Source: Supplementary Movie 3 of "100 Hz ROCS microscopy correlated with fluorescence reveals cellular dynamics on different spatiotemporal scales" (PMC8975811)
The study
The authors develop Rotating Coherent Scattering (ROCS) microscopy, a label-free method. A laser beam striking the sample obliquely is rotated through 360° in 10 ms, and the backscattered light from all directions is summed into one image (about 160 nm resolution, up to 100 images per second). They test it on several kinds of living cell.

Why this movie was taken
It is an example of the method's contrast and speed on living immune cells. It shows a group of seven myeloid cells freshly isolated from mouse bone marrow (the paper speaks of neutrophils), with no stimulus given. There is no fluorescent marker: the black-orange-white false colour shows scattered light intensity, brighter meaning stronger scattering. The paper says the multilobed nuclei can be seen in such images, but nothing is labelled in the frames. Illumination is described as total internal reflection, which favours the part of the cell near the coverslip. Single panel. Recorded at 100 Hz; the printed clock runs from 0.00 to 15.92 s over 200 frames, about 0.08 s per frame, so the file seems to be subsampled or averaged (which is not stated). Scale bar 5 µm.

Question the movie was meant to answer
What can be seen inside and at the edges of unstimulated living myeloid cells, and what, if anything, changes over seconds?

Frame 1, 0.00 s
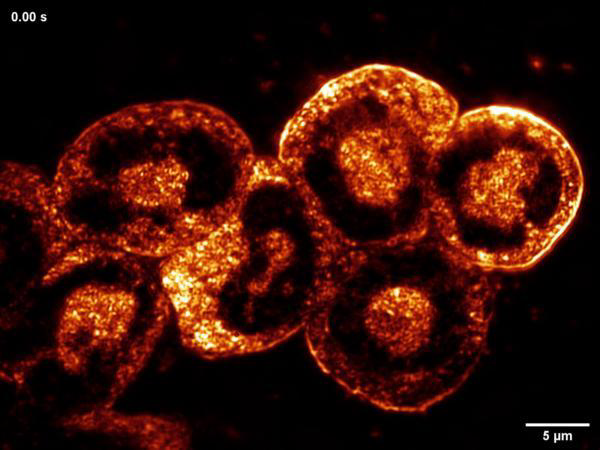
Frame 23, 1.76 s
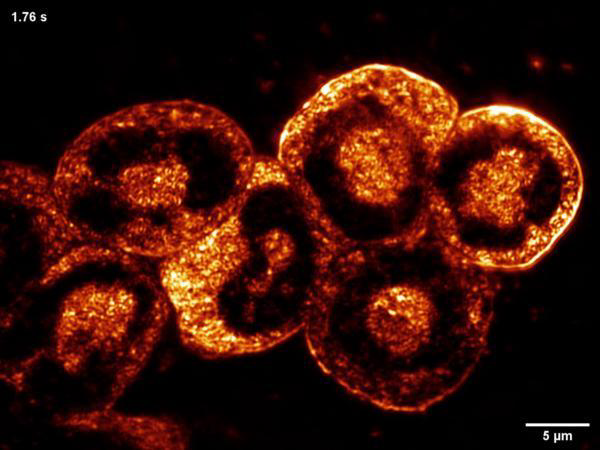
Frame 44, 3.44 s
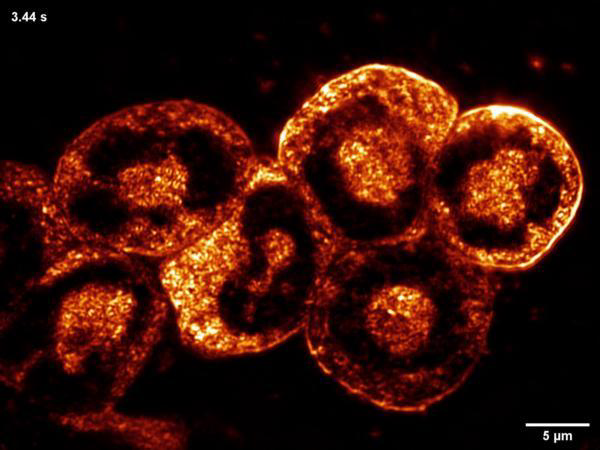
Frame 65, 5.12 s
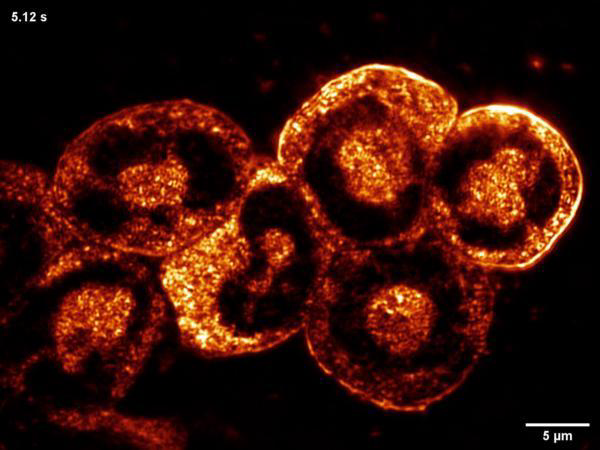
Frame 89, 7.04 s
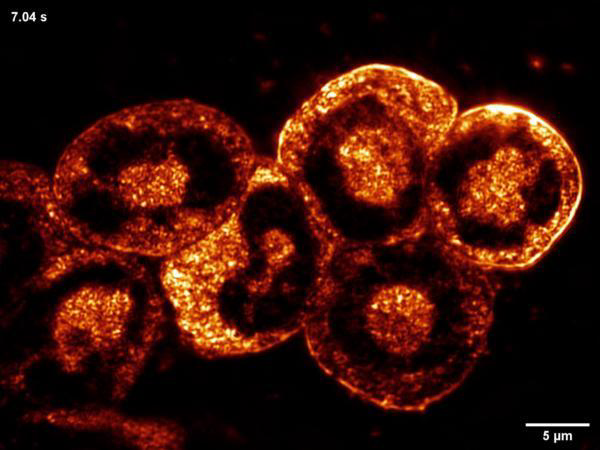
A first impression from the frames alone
One unstimulated cell peels off its neighbour, with a decelerating separation that resembles relaxation more than steady crawling. Seen: the two flanks touch at 0.00 s. The gap is about 0.5 µm at 3.44 s, 0.9 µm at 7.04 s, 1.1 µm at 11.04 s and 1.3 µm by 15.04 s, while the neighbours stay put. The edge cell's granular centre moves almost 0.5 µm the same way and its outer band deforms. Established: mouse marrow neutrophils crawl at about 0.08-0.15 µm/s (PMC3115979), and only the early part of this separation reaches that rate. Inference: a flank that slows throughout fits viscoelastic recoil after adhesion to the neighbour fails, or a cell spreading and settling elsewhere, at least as well as sustained migration. A response to illumination is also possible, since the fastest phase falls early in the recording. The background mentions no such separation.

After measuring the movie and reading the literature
A resting immune cell pulls off its neighbour
In a 16-second label-free movie, one of seven unstimulated mouse marrow cells draws its flank about one micrometre back from its bright neighbour, at a nearly steady pace for about ten seconds and then more slowly, rather than slowing from the moment of release; what drives it was not tested.

One of the seven unstimulated marrow cells in this movie, at the lower left, draws its flank away from the bright cell beside it. The cause is untested: the movie has no marker, no inhibitor and no second event, and the cell's far side is outside the frame.

What is seen is solid. The flank's outer ridge moves about 1 µm in 15 s while the facing edge of the central cell stays within 0.1 µm at the two best positions, and the gap floor drops about tenfold. The cell's granular centre follows by 0.36 µm left and 0.22 µm down; no tracked region of the six other cells moves more than 0.16 µm. In Movie 2 neither of two cells does this; cores and junctions move at most 0.01 µm, though one region at the left shifts 0.17 µm.

The reader's description of the time course is wrong in its main point. The flank does not slow from the start: its speed rises to about 0.09 µm/s by 2-8 s and falls later. In all five tracked rows the second five seconds are as fast as the first or faster. Three rows clearly favour a steady phase followed by slowing; two are described about as well by constant speed. Independent registration puts the break at 9.1 s for the flank and 9.7 s for the granular centre. The late slowing is real, and an exponential beats constant speed in the pooled flank fit, so recoil is weakened and not excluded.

The movement is a change of shape: the upper flank goes left and the lower flank right. Other contacts change only in part. The junction under the top-left cell darkens at six of ten columns and brightens at four; the link from the lower tip to the object beneath weakens and then wavers.

I infer ordinary active retraction with repositioning or rounding. The speed lies at the low end of that published for mouse neutrophils in gradients, but the body moves about a third as fast as the flank, and no front is seen. Against any simple reading, the flank dims by 40-50%, so it may partly leave the thin lit layer. A light trigger is unlikely with one cell in seven responding, but exposure before the first frame is unknown.

The paper does not describe the event in the passages I read; Fig. 2a shows a still of this field with an inset over part of the cell. The nearest paper opened, on active rounding of HeLa cells after partial de-adhesion, makes this a familiar kind of event. What remains new is one short kinetic record. A wider field, longer recording and a myosin inhibitor would decide between retraction and recoil.

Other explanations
1. Passive recoil after adhesion fails (about 22%). For: late slowing; exponential beats constant speed in the pooled flank fit and in the core; swing of the lower tip. Against: simple recoil should be fastest first, but 5 of 5 rows and the block track are not; a hinge beats an exponential in the core too (AICc -199.3 v -187.6). A recoil limited by bonds yielding one after another still fits.
2. Tilt or lifting out of the illuminated layer (main cause about 15%; contributor likely). For: flank dims 40-50%. Against: texture and core shift coherently (correlation about 0.98-0.99). No measurement of height is possible, so contact higher up is not excluded.
3. Light response as trigger (about 10%). For: about 1 mW continuous blue/violet; fibroblast traction can relax within 2 s of light. Against: 1 of 7 cells responds, fastest phase 2-8 s; J774 activity falls only 5% in 90 s (another cell type). Exposure before frame 1 is unknown.
4. Drift or file artefact (under 3%): six other cells move at most 0.16 µm and frame differences are even.

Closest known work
Nearest opened: PMC10165398 (opened): partly de-adhered HeLa cells round up by active cortical remodelling downstream of ROCK. Same: losing contacts goes with a change of shape. Different: enzyme-treated HeLa cells, substrate contacts, 15 min. PMC3115979 (passages): mean speeds 0.08-0.15 µm/s for mouse neutrophils in gradients; whole-cell speeds, not a flank leaving a neighbour. PMC8230032 (passages): pulled neutrophil tethers. PMC4965216 (passages): antibody-induced neutrophil clustering, no separation kinetics found. PMC4686977 and PMC8718804 (passages): light effects in other cells. PMC3808352 (NOT opened, abstract only): RhoA/myosin-dependent rear retraction in chemotaxing mouse neutrophils; probably closest in kind, so a lead only. Left as new: one seconds-scale, label-free record of a resting marrow cell leaving a cluster neighbour.

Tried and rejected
Half-maximum edge tracking jumped between bands and its fits were discarded; positions 308-311 jump late in a check, and rows 298-300 hit the search limit near 15 s. An ordered peel front was sought and not found. Clean opening of three contacts, as I first wrote, is narrowed: the top-left junction opens at 6 of 10 columns and brightens at 4, and the lower saddle only weakens. Pure shift or rotation rejected by the incompatible directions of core, upper and lower flank. Drift, bleaching, saturation and repeated frames rejected.

